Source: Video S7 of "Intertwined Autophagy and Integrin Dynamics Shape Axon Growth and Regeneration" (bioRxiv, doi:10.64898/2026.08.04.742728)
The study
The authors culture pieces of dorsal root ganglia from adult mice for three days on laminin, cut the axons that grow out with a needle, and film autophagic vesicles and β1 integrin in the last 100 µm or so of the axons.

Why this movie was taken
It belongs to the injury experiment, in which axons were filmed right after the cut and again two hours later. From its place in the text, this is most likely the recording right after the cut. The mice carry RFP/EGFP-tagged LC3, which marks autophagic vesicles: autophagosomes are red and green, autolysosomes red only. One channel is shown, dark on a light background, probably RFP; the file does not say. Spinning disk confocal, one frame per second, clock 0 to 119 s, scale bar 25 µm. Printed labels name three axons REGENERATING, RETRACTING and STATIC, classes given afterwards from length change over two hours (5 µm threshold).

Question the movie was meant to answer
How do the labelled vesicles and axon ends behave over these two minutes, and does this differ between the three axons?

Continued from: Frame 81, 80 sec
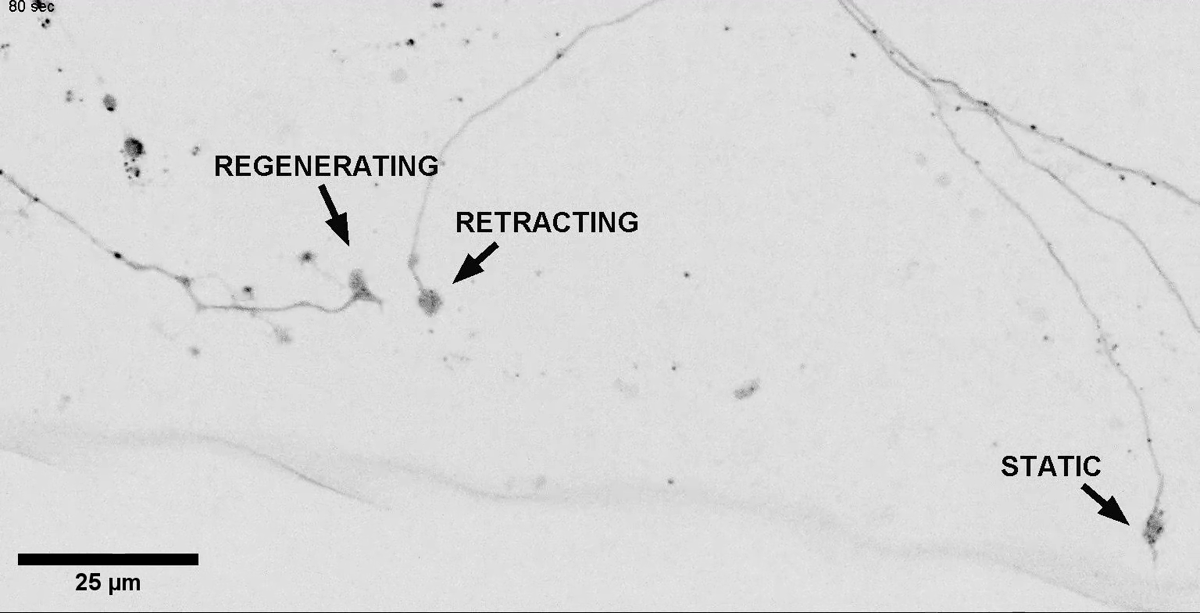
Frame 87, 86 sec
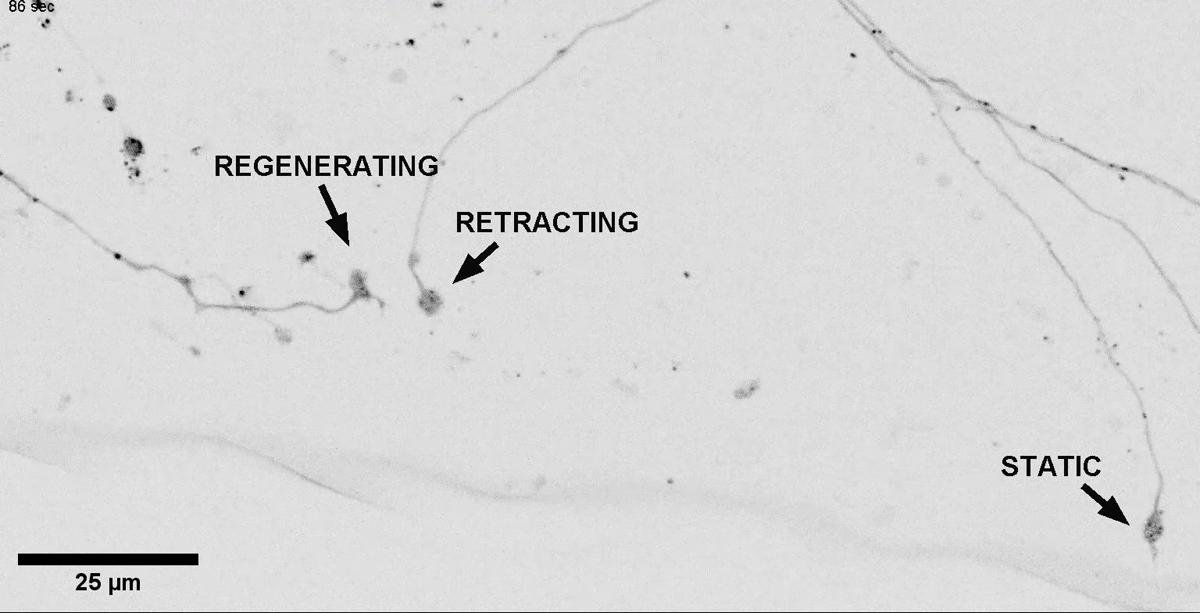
The static axon's LC3 vesicle keeps travelling from the injured ending toward the cell body. It goes from about 12.5 to 16 µm behind the swelling's centre by 86 s, roughly 0.6 µm/s, slower than before its brief halt around 80–82 s but in the same direction. Dynein remains the likely motor. No new vesicle follows it out of the neck, so export here is occasional rather than a stream.

In the unlabelled neighbouring axon, a vesicle covers about 4.5 µm in the direction of the shared bundle and comes to lie beside another punctum, so the same direction of transport is not special to the cut, static axon.

In the side-branch body, a dense punctum fades into a faint ring by 83–85 s, then reappears at the opposite edge at 86 s, as a vesicle tumbling through focus would. The regenerating axon's shaft punctum jumps about half a micrometre tipward at 84 s and returns within two seconds. The retracting axon's vesicle rests about 44 µm behind its tip, and no end measurably advances or withdraws.

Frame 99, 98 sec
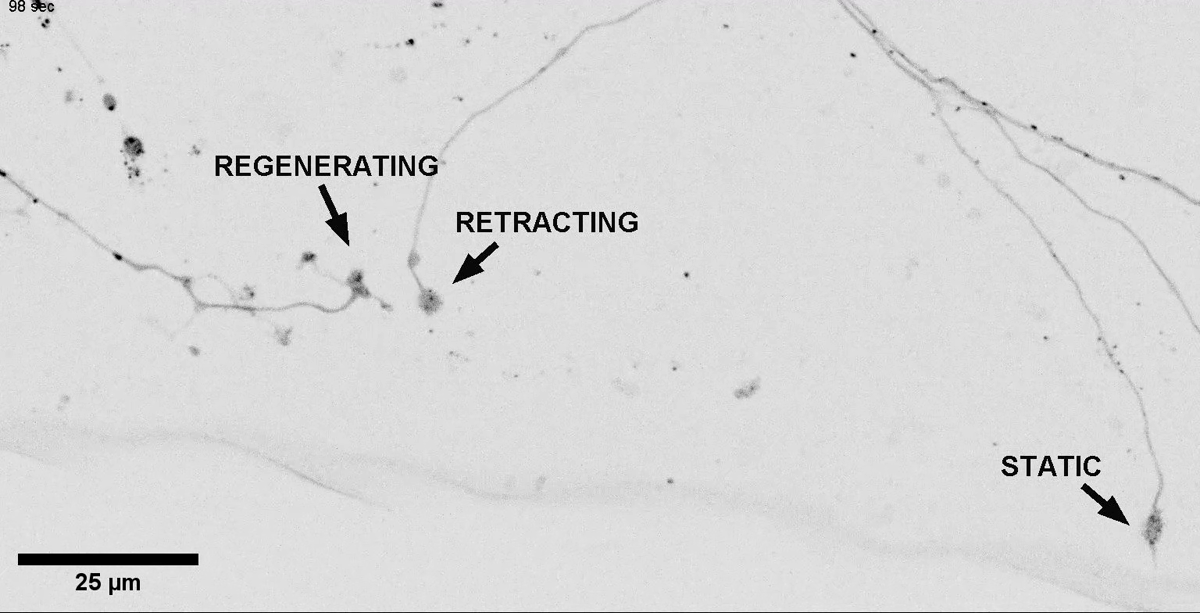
The regenerating axon starts extending its lateral process again after the pause since about 42 s. The end advances gradually by roughly 1 µm, mostly from about 90 s onward, and carries a small LC3-containing swelling with it. The shaft stays in place and the main tip narrows toward the process, so this is local protrusion, probably actin-driven, rather than advance of the whole ending. The process has now outlasted one stall, but it could still withdraw. The dense shaft punctum hardly moves, so protrusion does not require its transport.

In the static axon, the vesicle from the ending goes on from 16 to 20 µm by 89 s, halts there until about 95 s, and reaches about 23 µm by 98 s, close to stationary puncta. In the retracting axon, the vesicle resting 44 µm back sets off tipward again and gains about 3 µm. Its two swellings hold position and its withdrawal has not begun.

The side-branch body alternates between dense puncta, a ragged arc and a faint haze, still confined.

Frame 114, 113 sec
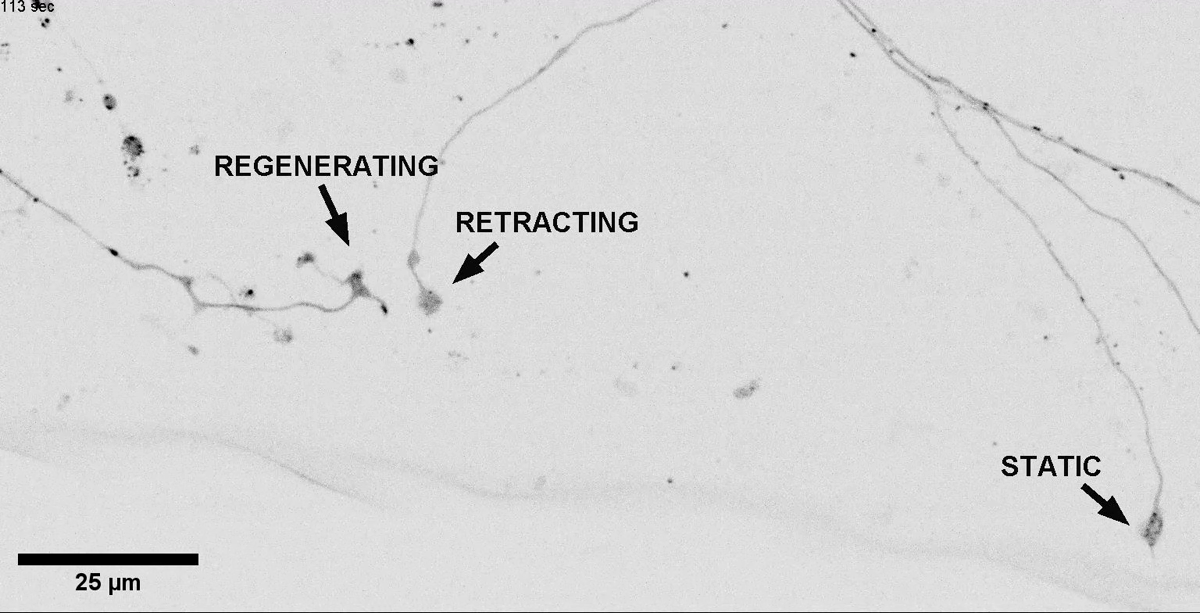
The regenerating axon concentrates LC3-positive material in the end of its lateral process. From about 102 s the end carries a dense spot while the process stops lengthening. A vesicle or LC3-rich cytoplasm may have moved in from the tip, or the existing end may have condensed; no path is visible. The protrusion has held through a second pause without advance of the whole ending.

The dense shaft punctum moves about 1 µm tipward by 102 s, returns by 106–108 s, then goes on to about 0.7 µm nearer the cell body than at 98 s. Such reversals suggest that kinesin and dynein both act on it, so a fixed tether alone is unlikely.

The static axon carries vesicles both ways. The one from its ending threads past the stationary puncta and runs from about 23 to 35 µm behind the swelling. A fainter one runs tipward from about 14 µm back, at about 1 µm/s, and reaches the neck by 109 s. In the retracting axon, the shaft vesicle comes within about 35 µm of the tip at 105 s, then turns back. Neither swelling shifts position.

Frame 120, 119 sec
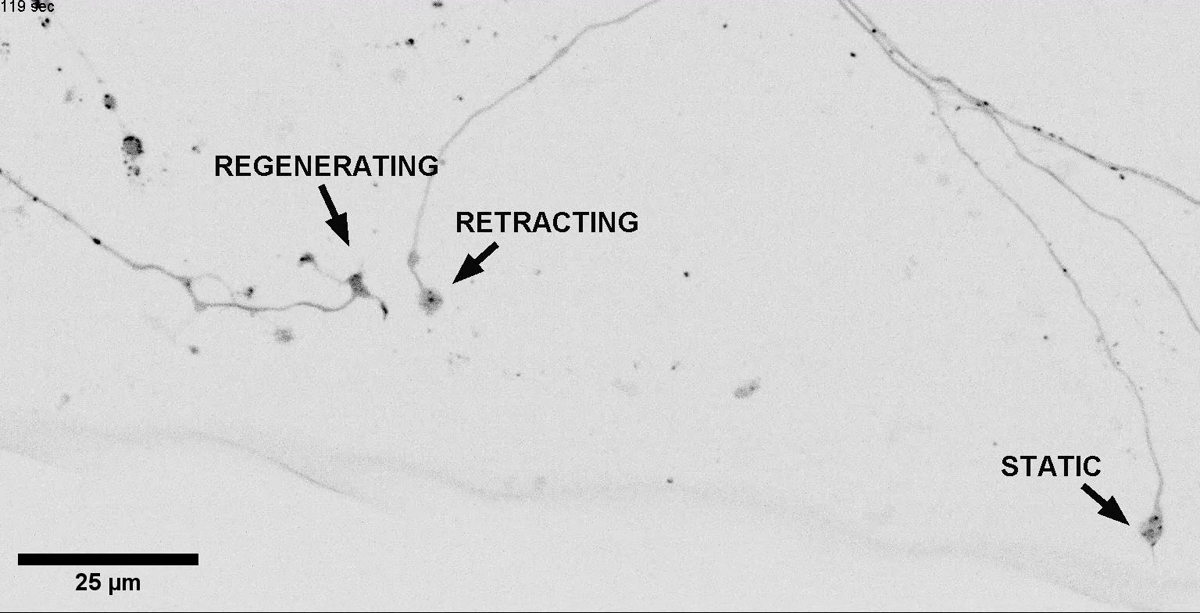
The regenerating axon finally transports its dense LC3 punctum toward the cell body. It picks up speed from about 116 s and covers nearly 3 µm in six seconds, reaching roughly 0.7 µm/s by the end, so dynein probably won after the reversals. It started about 35 µm behind the tip, so this is not export from the ending.

The static axon's vesicle runs another 4.5 µm the same way, at roughly 0.75 µm/s. Since it appeared at the neck at 67 s it has covered about 36 µm, averaging 0.7 µm/s including its pauses. In the retracting axon, the shaft vesicle reverses once more, and a dense punctum returns at the swelling's centre from about 115–116 s, probably by coming into focus. None leaves that swelling traceably.

The regenerating axon keeps its lateral process, with little further extension. Over two minutes only this axon builds a lengthening process, and no whole ending advances or withdraws. Cell-body-directed runs occur in all three shafts, so in these single examples they do not predict outcome; export from an ending is seen only in the static axon.

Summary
Cut sensory axons must reseal, then rebuild a growth cone, stall or retract. Meanwhile LC3-labelled vesicles gather in their swollen ends, and microtubule motors move them along the shafts. All three axons end in LC3-rich swellings at 0 s. The retracting axon carries a vesicle about 5 µm down its neck into the terminal swelling by 12 s. A second vesicle, tens of micrometres back in the same shaft, runs and reverses several times.

The static axon exports vesicles. One leaves the neck at 2–8 s; another appears there at 67 s and is 39 µm behind the swelling by 119 s, averaging 0.7 µm/s with pauses, plausible for dynein. A fainter one arrives from the shaft by 109 s. The regenerating axon starts a lateral process at about 24 s, extends it by 36 s, pauses, and resumes from about 90 s, with dense LC3 at its end from about 102 s. Its dense shaft vesicle rocks, reverses, then runs nearly 3 µm toward the cell body by 119 s. Focal shifts around 11 and 23 s dim all the shafts together, so those changes are not biological.

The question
The movie answers partly. Vesicles jostle inside swollen ends and make motor-like runs in both directions along the shafts. The clearest difference is in the ends: only the regenerating axon builds a lengthening process (24–36 s and 90–102 s). The static axon keeps a fine thread that does not grow, and neither non-regenerating swelling shifts, although the paired recording of this field shows the retracting ending about 6 µm farther back.

At the endings, vesicles enter the retracting swelling (11–12 s), leave the static one (2–8 s, 67 s onward) and arrive at its neck (109 s), while none is seen leaving the regenerating tip. Runs toward the cell body occur in all three shafts, so their presence does not separate the outcomes. With one axon per class, two minutes, one channel and changing focus, none of this can be generalised.

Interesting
1. An injured ending that will not grow still exports LC3 vesicles over long distances. In rat optic nerve, crush rapidly reduces retrograde LC3 transport [PMC11134632], so sensory axons may keep their tracks or dynein better, or the two preparations may simply differ. I am confident about the run, unsure about the comparison. Filming the same axons before and after the cut, with a microtubule label, would test this.

2. Vesicles in the regenerating and retracting shafts pause and reverse before longer runs. Pausing therefore need not mean permanent anchoring; opposing motors may compete. I am confident about the motion, less about the cause. Acute dynein or kinesin inhibition, with a lysosome marker, could show whether departure follows maturation.

3. The regenerating tip loses about 40% of its LC3 signal between 10–20 s and 60–70 s, against about 10–15% in the other swellings and almost none in its own shaft, while it reshapes and protrudes. Vesicles may disperse or be used locally, or the tip may thin or tilt out of focus. My confidence in a biological cause is low to moderate. Fast volumetric imaging of EGFP, RFP and β1 integrin would separate these.

